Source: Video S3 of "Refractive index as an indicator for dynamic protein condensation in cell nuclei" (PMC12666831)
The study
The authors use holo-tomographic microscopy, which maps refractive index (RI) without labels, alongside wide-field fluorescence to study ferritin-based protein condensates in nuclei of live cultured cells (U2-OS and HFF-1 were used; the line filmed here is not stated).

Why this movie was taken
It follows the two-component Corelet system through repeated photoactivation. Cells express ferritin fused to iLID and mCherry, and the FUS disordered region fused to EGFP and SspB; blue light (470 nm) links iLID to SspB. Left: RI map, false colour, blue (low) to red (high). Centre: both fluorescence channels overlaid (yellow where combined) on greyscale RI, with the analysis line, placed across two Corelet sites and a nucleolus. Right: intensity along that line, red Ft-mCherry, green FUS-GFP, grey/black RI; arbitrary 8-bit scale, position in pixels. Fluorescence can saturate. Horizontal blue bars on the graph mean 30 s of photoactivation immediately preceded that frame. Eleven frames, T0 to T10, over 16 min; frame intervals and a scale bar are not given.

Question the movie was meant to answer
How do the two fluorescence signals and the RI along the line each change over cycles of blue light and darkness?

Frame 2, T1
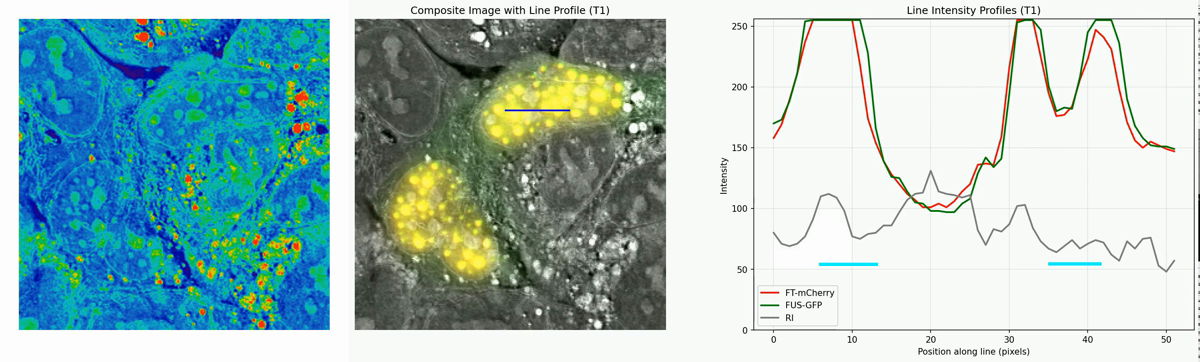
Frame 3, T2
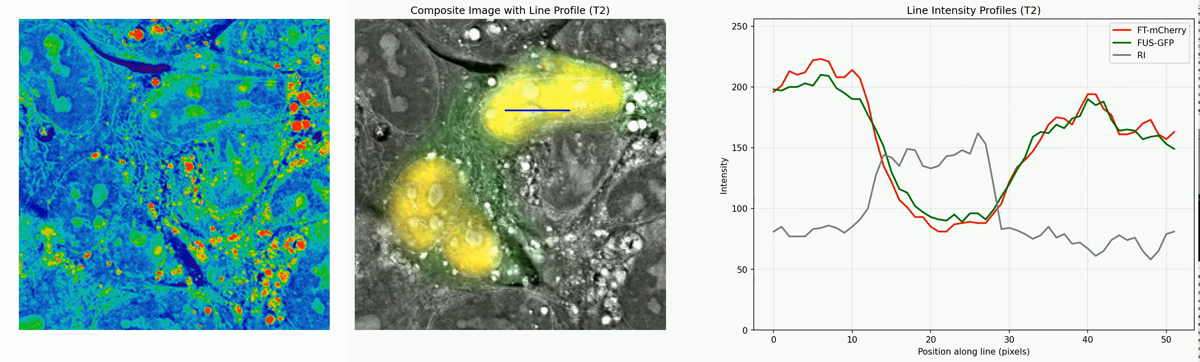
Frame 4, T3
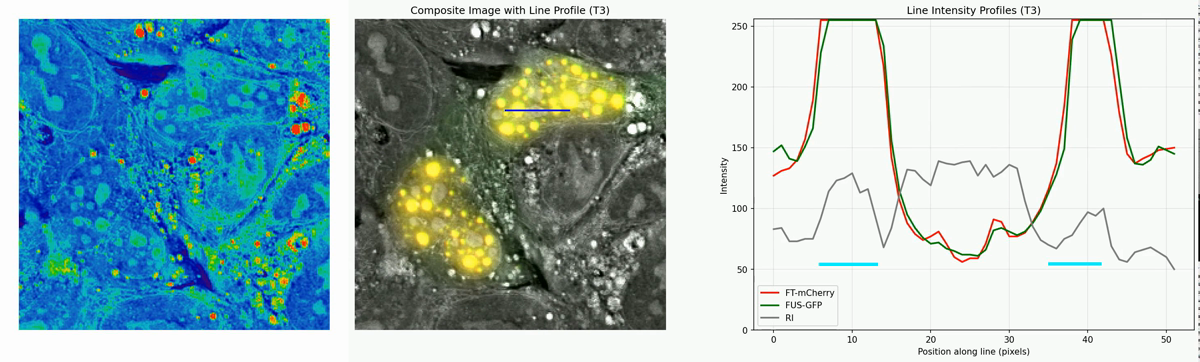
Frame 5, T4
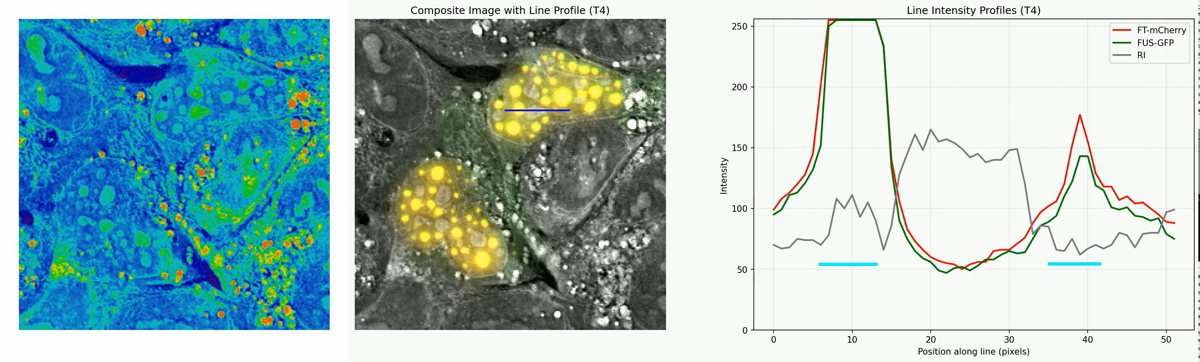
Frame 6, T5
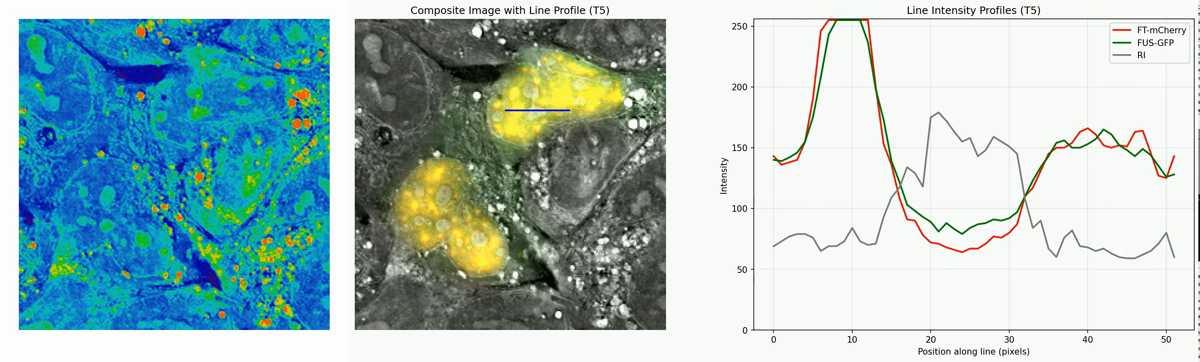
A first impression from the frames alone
Droplets return to the same nuclear places in successive cycles, perhaps even after the nucleoplasm looked almost even. Seen: the T8 droplet layout closely repeats T4, with three diffuse dark frames between, and most of the larger T8 droplets form in the brightest fifth of the T7 nucleoplasm. Seen by eye: after the near-uniform T2, the T3 layout in the lower nucleus also resembles T1, allowing for a small nuclear shift, and the first line site condenses again. Inference: residual patches can explain T8 but hardly T3. Recurrence through T2 would point to fixed permissive pockets in chromatin or sub-visible ferritin clusters acting as seeds.

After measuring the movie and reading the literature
Light-induced droplets re-form at the same sites
In two filmed nuclei, most light-induced protein droplets returned to their earlier places in the last cycle and about a third to two fifths did so in the first, as the authors already report; the dark frame that looked even is not even, and what holds the places is not settled.

What cannot be settled comes first: the movie has no chromatin marker and no long, fully even dark period, so the cause of site return is untested. Two nuclei from one field were counted, plus one nucleus in another movie.

Return itself is real. Between T4 and T8, 47 of 52 droplets came back within about half a micrometre, against 13-15% by chance, whether or not droplets were masked during alignment. Between T1 and T3 return is weaker: 22 of 50, falling to 18 of 50 with droplets masked, against about 16%. Most T3 droplets therefore do not sit on a T1 site. T3 to T4 gives 29 of 55 although only two minutes separate them, and early frames align less well, so I draw no conclusion from the rise over cycles.

The 'near-uniform' T2 is not uniform. It looks flat in the yellow composite; the separate channels show patches, resembling T0 at r=0.85-0.86. As a map, T3 follows T2 (r=0.63-0.65) more than T1 (0.51-0.53). But T2 patches do not significantly pick individual returning droplets: T1 sites on bright GFP patches returned 15 of 44 times, others 3 of 17, and mCherry leaned the other way, 5 of 24 against 13 of 37. So T2 weakens the first reader's premise without refuting pockets or seeds.

For T8 the GFP evidence for residue is stronger: 36 of 39 T7 patches that had held a T4 droplet condensed again, against 3 of 10 that had not. That contrast also shows that history matters, not brightness alone. mCherry did not separate returning sites (28 of 31 against 19 of 24). After fitting both dark channels over T5-T7, T4 still predicted T8 (partial r 0.30 and 0.56). Blurred wide-field images could leave such a remainder; I did not simulate that.

In Video S4, 65-77% of second-pulse droplets match the first, against 27% by chance, with visible spots persisting in the dark.

My preferred reading, surviving enrichment over an uneven nucleoplasm, is inference at about 60%; chromatin pockets or hidden seeds stay open.

The authors already write that 'recondensation occurs in the same locations repeatedly' and suggest chromatin voids (Fig. 4). Chromatin's influence on Corelets has been studied elsewhere (PMC12254321). Left as new are the counts and the mixed residue test. Long darkness with mCherry-only imaging and a chromatin marker would decide.

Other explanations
(1) Fixed or reshaped permissive pockets in chromatin, mainly: about 25%. For: site history adds information beyond dark fluorescence; T0 and T2 share a pattern; T4-T8 return with modest dark signal in some sites (6/11 GFP, 19/24 mCherry). Against: 3/10 return-like events at T7 patches lacking a T4 droplet fits neither account clearly; no chromatin image.
(2) Sub-visible ferritin seeds: about 12%. For: the same remainder. Against: the mCherry (ferritin) dark map at T2 does not mark T3 droplets in the lower nucleus, though seeds below detection would not show.
(3) Artefact alone: about 3%. No duplicate frames; droplet-masked registration keeps T4-T8 unchanged and T1-T3 above chance. Poor early registration may lower T1-T3.
(4) Imaging light keeping iLID partly active could feed account one; established knowledge, not testable here.

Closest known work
PMC12666831 (source, opened): same observation, same chromatin-void idea. What is left: overlap counts, and a test of dark residue against site history.
PMC12254321 (passages opened): nearest other paper; FUS Corelets in U2OS nuclei, homogenised chromatin slows and shrinks condensates. No repeated-cycle return in the passages read.
PMC10104779 (passages opened): suggests chromatin stiffness could favour nucleation at specific places; no cycling return in passages read.
PMC6023754: a lead from memory, not in the open collection, unread and not used as evidence.

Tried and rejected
Chance placement (uniform, bright-region, density-weighted), nucleolar avoidance alone (correlations persist in open nucleoplasm), duplicate frames (16), droplets driving the registration (39). Withdrawn from my first version: that T2 patches refute the pockets/seeds reading. Not possible: chromatin stain, long dark wait, mCherry-only imaging. Not done: a blur simulation of the remainder.

